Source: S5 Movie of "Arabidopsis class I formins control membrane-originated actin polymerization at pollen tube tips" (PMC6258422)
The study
The authors use T-DNA insertion mutants, GFP fusions and live-cell imaging to ask what two class I formins, AtFH3 and AtFH5, do in Arabidopsis pollen tubes. Formins are proteins that can nucleate and elongate actin filaments; class I plant formins carry an N-terminal transmembrane domain.

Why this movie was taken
It is part of the description of where AtFH3 is found in living pollen tubes. It shows one pollen tube, described as growing, from a plant carrying AtFH3 fused to eGFP, driven by the AtFH3 promoter, in the fh3-1 (AtFH3 knockout) background. Green is AtFH3-eGFP, the only marker; actin itself is not labelled. Single panel, confocal fluorescence; whether each frame is a single optical section is not stated for this movie. Images were taken every 3 s; the printed clock runs from 0 to 297 s (100 frames). Scale bar 10 µm. No drug treatment is mentioned.

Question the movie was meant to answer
Where in the pollen tube is AtFH3-eGFP found, and does its distribution change over time?

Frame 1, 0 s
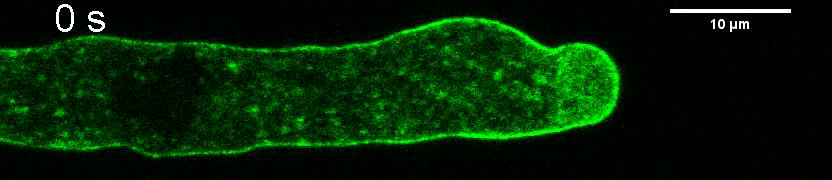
A pollen tube is a single cell that carries sperm to the ovule by tip growth: secretory vesicles fuse with the plasma membrane at the apex, adding membrane and wall material, while turgor stretches the soft apical wall. In pollen tubes generally, long actin cables in the shank carry organelles and vesicles, and finer, dynamic filaments near the tip organise vesicle delivery. Class I formins can build such filaments from a membrane, so where AtFH3 sits suggests where it could start them. Actin is unlabelled here, so the movie can test only AtFH3's location and whether it shifts.

At the start, AtFH3-eGFP lines the plasma membrane along the whole visible tube, as expected for a transmembrane protein. It is strong not only around the apex but back across the bulge, where it is at least half again as bright as along the older shank. It also fills the apical dome as a dense haze, probably tightly packed vesicles too small to resolve, while scattered puncta in the shank are probably larger endomembrane compartments. A dark region farther back excludes the marker and may be a vacuole or nucleus. The dome is narrower than the swollen, one-sided bulge just behind it, which suggests that growth recently slowed or turned before a narrower tip emerged. One frame cannot show growth; advance into the empty space ahead would.

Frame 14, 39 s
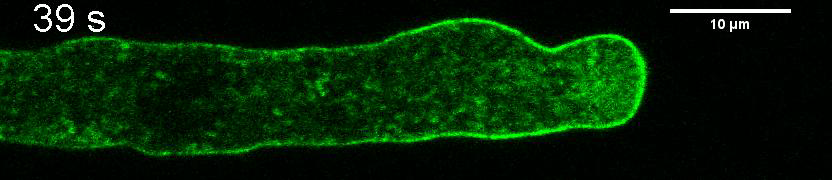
The tube is growing: its apex advances about 2 µm in 39 s, roughly 3.4 µm/min and fairly steadily, while the bulge behind stays in place. Expansion is therefore confined to the dome, as expected for tip growth. The dome also widens, mainly on the bulge side, so wall yielding or vesicle delivery is probably greater on that flank. This fits the earlier idea of a narrow tip re-emerging.

AtFH3-eGFP remains continuous along the apical membrane as new surface is added, so fresh protein must reach it, probably by vesicle fusion. The cytoplasmic haze moves forward with the dome but becomes patchier and somewhat weaker, with transient clumps, suggesting a vesicle pool that is constantly remixed; bleaching could contribute to the dimming. Labelled puncta behind the dome stream in two directions: forward beside the flank opposite the bulge, at about 0.1 µm/s, and more weakly backward near the tube's midline. This resembles the reverse-fountain streaming of pollen tubes, in which myosin on actin cables drives cortical flow tipward and central flow back (PMC7744591), although no forward flow is clear beside the bulge.

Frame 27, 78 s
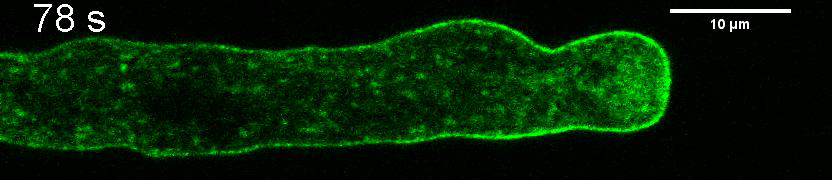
The tube keeps extending by tip growth at nearly the same pace: the apex gains another 2 µm or so (about 3.2 µm/min), while the bulge and neck stay put. The dome also broadens slightly and its front flattens, now with a slight swelling on the flank opposite the bulge. Wall yielding is therefore no longer biased to the bulge side, and the new tip is probably regaining a fuller tube width.

AtFH3-eGFP stays continuous along the advancing membrane, so its supply keeps pace with surface expansion. The cytoplasmic haze is remodelled faster than the tip advances: clumps form and disperse within seconds, and dark gaps open and close at its rear. By 78 s it is densest in the front of the dome. The gaps are probably unlabelled organelles streaming in and displacing vesicles, although movement through the focal plane could look similar. Thus AtFH3's overall pattern persists while its internal pool turns over or mixes.

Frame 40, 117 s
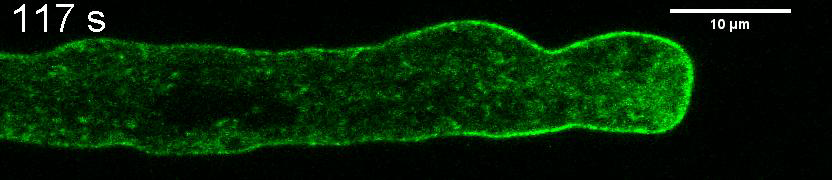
Tip growth continues at only a slightly lower pace: the apex gains about 1.9 µm (2.9 µm/min) without a visible pause, while bulge and neck hold their positions. The dome keeps a broad, blunt front, but its leading point shifts slightly toward the bulge side. The place where the wall yields most therefore probably wanders across the apex, perhaps as vesicle delivery shifts.

AtFH3-eGFP still lines the advancing membrane without a gap. Behind it, the internal pool sheds material rearward: a dense streak separates from the dome's mass at about 102-105 s, passes back through the neck by about 5 µm by 111 s as it breaks up, and has gone by 117 s, when the haze lies mainly at the front and on the flank opposite the bulge. The streak is probably labelled vesicles leaving the apex with the central return flow, which runs on actin cables in pollen tubes (PMC7744591). Delivery and export together would keep the pool in turnover.

In the shank, the marker-free region lengthens toward the tip: its front edge advances about 3 µm and its rear edge about 1 µm. A deformable organelle, such as a vacuole or nucleus, is probably being drawn forward.

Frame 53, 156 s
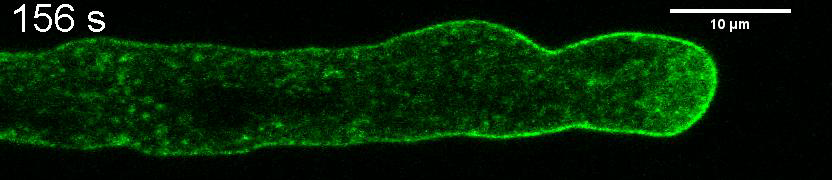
The tube keeps growing at its steady pace, gaining about 2 µm (roughly 3 µm/min), but it reshapes its apex. The blunt front first tilts toward the bulge side, then rounds off by 156 s as the opposite shoulder becomes more sloped. This supports the idea that the fastest-yielding part of the wall wanders, here back toward the middle.

AtFH3-eGFP still lines the whole apical membrane. Its internal pool condenses by 138 s into a compact mass with a sharp rear edge, becomes ragged at 144 s, splits into a frontal band and a rear patch at 150 s, then spreads out again. Larger organelles probably press in from behind and briefly corral the vesicles, perhaps guided by actin. Growth does not pause, so tip extension tolerates these rearrangements.

In the shank, the marker-free region is still carried forward: its centre advances about 2 µm, keeping up with the tip. Its middle fills in briefly around 144 s and its contrast drops, but its full length is still about 14 µm at 156 s, so the dimming is probably marker-bearing material passing over it or a focal change. A second marker-free region enters view behind it, as if organelles are following in a train.

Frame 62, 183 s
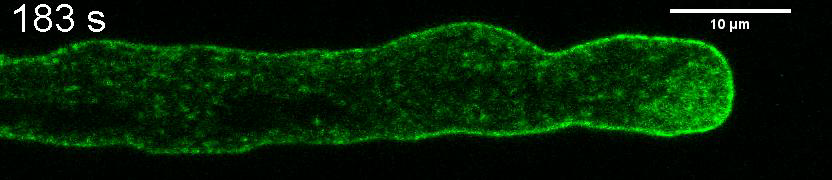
The tube keeps advancing at its steady pace, about 1.4 µm in 27 s (roughly 3 µm/min), but expansion swings toward the flank opposite the bulge. That shoulder, sloped at 156 s, fills out gradually and is nearly square by 180 s, leaving a blunt front. This is further support for a fast-yielding zone that wanders across the apex while overall growth stays constant.

AtFH3-eGFP still lines the expanding membrane without a gap. Its internal pool retreats from the bulge-side flank, where a dark gap opens, and by 180-183 s it lies mainly at the front and on the expanding side, with a slanting rear edge. Vesicles may be feeding growth there, but the pool shifts as the shoulder fills, so cause and effect cannot be separated, and at 117 s pool and leading point lay on opposite sides.

The leading marker-free region in the shank is distinct again and has moved on by more than 2 µm. Its rear edge now catches up with its front, so it shortens to about 11 µm while travelling. An organelle that stretches forward and then pulls in its rear fits this better than a change of focus.

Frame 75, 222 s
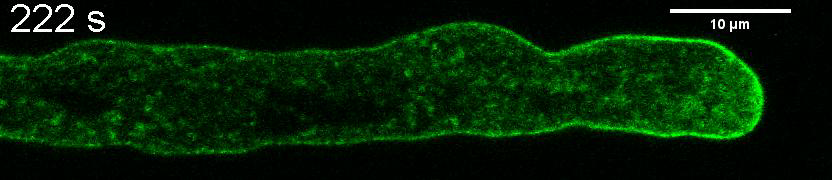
The tube keeps elongating, slightly faster than before: its apex gains about 2.5 µm in 39 s (nearly 4 µm/min), most quickly between 195 and 210 s. The extra speed is modest and comes as the apex narrows. The bulge-side shoulder slopes back progressively from 195 s while the leading point stays toward the opposite flank, turning the blunt front into a tapered one. Wall yielding has probably become focused on a smaller apical patch, so the same added wall could produce more forward advance.

AtFH3-eGFP still lines the apex without a gap. Its band at the front thickens only in the last two frames, to about 0.7 µm at 222 s from 0.4 µm, perhaps from vesicles against the membrane or a tilted membrane in focus. Its internal pool spreads, condenses into a rounded mass at 210 s, then loosens into patches by 222 s, although the mean signal behind the apex falls by only about a tenth. Growth continues throughout, so the pool's compactness matters little from moment to moment.

The leading marker-free region advances about 3.5 µm, more than the tip, so this organelle is gaining on the apex.

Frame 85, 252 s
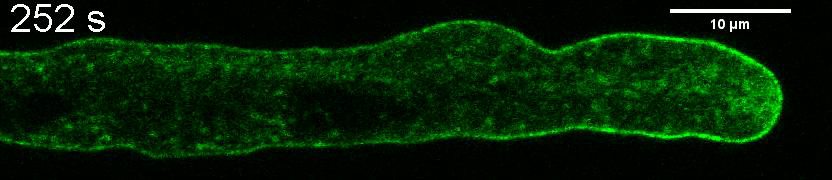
The tube returns to its usual pace, extending about 1.6 µm in 30 s (roughly 3.1 µm/min) without a visible pause, yet its apex stays tapered. This weakens my earlier suggestion that narrowing the apex gave more forward advance, because the taper has outlasted the faster spell. The bulge-side shoulder lengthens into a long slope while the opposite flank swells slightly outward, so the growth axis is probably turning toward that flank.

AtFH3-eGFP's membrane band flickers at the leading point: the thick band of 222 s has gone by 225 s, and the front dims at 225 s and again at 243-246 s, each time recovering by the next frame or two and never breaking. Such short dips are more likely slight tilt or focus changes than real loss of protein, although brief dilution by fresh membrane cannot be excluded. Meanwhile the patchy internal pool re-forms at the front, with a clear rear edge at 237 s and again at 246 s, before it becomes patchy by 252 s. Its signal at 243 s regains that of 186-210 s, so the patches at 222 s came mainly from redistribution, not bleaching.

The leading marker-free region moves another 2.6 µm forward, again more than the tip.

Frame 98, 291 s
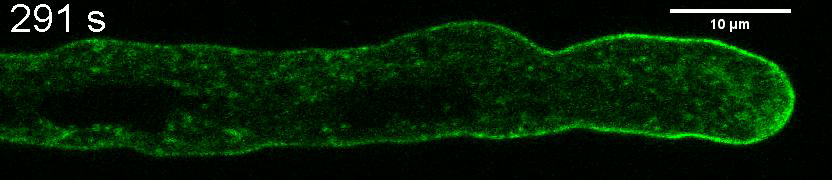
The tube is slowing: its apex gains only about 1 µm in 39 s, roughly half the previous pace. Most of the gain comes before 270 s (about 2.2 µm/min), and it then creeps forward at about 1 µm/min with its taper intact. Wall yielding, turgor or vesicle fusion could be limiting; whether this is a temporary dip cannot yet be told.

AtFH3-eGFP still lines the apex without a gap, so it does not leave the membrane as growth slows. Its internal pool presses against the front at 264 s, breaks up, clumps farther back at 279 s, then lies mainly at the front of the flank opposite the bulge by 291 s. The pool also dims by about a fifth, but cytoplasm in the bulge dims as much, so this is not a specific loss of apical vesicles. Frontal accumulation thus occurs during both faster and slower growth.

In the shank, the leading marker-free region moves about 4.5 µm forward while the tip gains 1 µm, so organelle transport continues as growth slows. Its front is now about 26 µm behind the apex. The vegetative nucleus sits near 65 µm in tubes grown through a pistil (PMC7529407), so a vacuole is at least as likely as the nucleus. Another marker-free region lengthens behind it.

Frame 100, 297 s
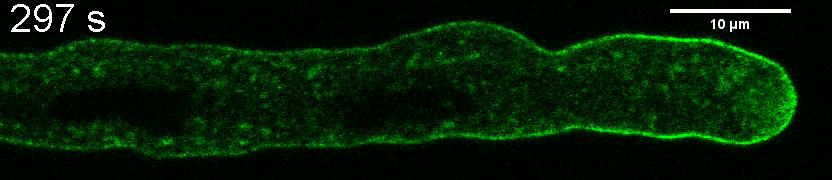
The tube is still growing when the movie ends: its apex gains about 0.15 µm in 6 s, or roughly 1.5 µm/min. The slow creep was therefore not an arrest, but this interval is too short to show recovery. The internal AtFH3-eGFP pool stays at the front, still weighted to the flank opposite the bulge, while the apical membrane stays labelled without a gap. The leading marker-free region shows no clear movement in so short a time.

Across about 15 µm of growth, AtFH3 keeps its place along the whole plasma membrane while its cytoplasmic pool is remixed within seconds. The membrane of the bulge and that of the older shank have each lost roughly half their signal, so the bulge stays nearly twice as bright as the shank; bleaching probably accounts for much of this shared loss. The growing apex fades far less, as expected if it is renewed with fresh, unbleached protein. In other work AtFH3 barely diffuses in the membrane (PMC9232206), so the protein probably stays near where it is inserted. From this membrane AtFH3 could nucleate actin, but without an actin label the movie cannot show where it does.

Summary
A pollen tube grows only at its tip, where vesicle fusion adds membrane and wall while turgor stretches the soft apex. AtFH3, a membrane-spanning formin, could nucleate actin from the surface it occupies. This tube advanced about 15 µm in 297 s while its older bulge and neck stayed in place, confining expansion to the apex. Growth ran at about 3 µm/min to 183 s, was briefly faster (about 4 µm/min) between 195 and 210 s, and slowed after 252 s, falling to about 1-2 µm/min without stopping. The apex changed from a narrow dome (0 s) to a broad, blunt front (78-183 s), then a lopsided taper (222-297 s), so the wall probably yielded fastest at shifting places. AtFH3-eGFP lined the membrane throughout, so its supply kept pace with new surface. Its cytoplasmic pool, probably vesicles, repeatedly condensed and dispersed within seconds. Puncta moved forward beside the flank opposite the bulge and, in the first half of the movie, backward near the midline (about 0.3 µm/s), resembling one side of reverse-fountain streaming. A marker-free organelle was carried about 20 µm forward along the shank, gaining on the tip; a vacuole or nucleus is possible.

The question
AtFH3-eGFP is found along the plasma membrane of the whole visible tube, in a cytoplasmic haze in the apical dome, and in scattered shank puncta. The membrane pattern persists as the tube grows: it is always present in the shank and stronger toward the tip (0, 78, 183, 297 s). This differs from the matching AtFH5-eGFP movie, where the membrane line is clear mainly around the apex, and agrees with later work (PMC9232206). The internal pool does change: it is dense at 0 s, lies toward the front and one flank at 183 s, and is patchy at 222 and 252 s. The movie answers location clearly for this tube. It answers change over time partly: redistribution is visible, but bleaching and focus affect brightness, and vesicle identity is inferred. It cannot show where AtFH3 builds actin.

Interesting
1. The fastest-expanding part of the apex wanders, ending in a taper turned toward the flank opposite the bulge. The shape change is clear; a moving site of exocytosis or wall softening is a guess. Imaging an exocytosis marker and a pectin dye, in wild type and *fh3-1*, could test it.

2. The apical pool changes shape far more than amount. From 39 to about 250 s its mean signal falls only about 10-15% while it condenses, splits and spreads, and growth does not follow those shapes (compact at 210 s, patchy at 222 s). It dims by about a fifth as growth slows after 252 s, but cytoplasm farther back dims as much, so no cause can be read from it. I am moderately sure, since one focal plane can miss vesicles. Fast volume imaging with RabA4b and actin markers could test this.

3. The membrane of the bulge fades to about half between 0 and 297 s, but so does the older shank, so their ratio stays near 1.8-1.9 while the growing surface stays bright. Shared bleaching explains most of the fading; the bulge's lasting excess suggests that AtFH3 stays where it is inserted. AtFH3 diffuses little and, unlike AtFH5, keeps its distribution under brefeldin A (PMC9232206), so rapid retrieval is less likely. I am moderately sure, because the brightest membrane is near the display limit early on. Local photoconversion at the tip, followed as the tube grows past, would test it.

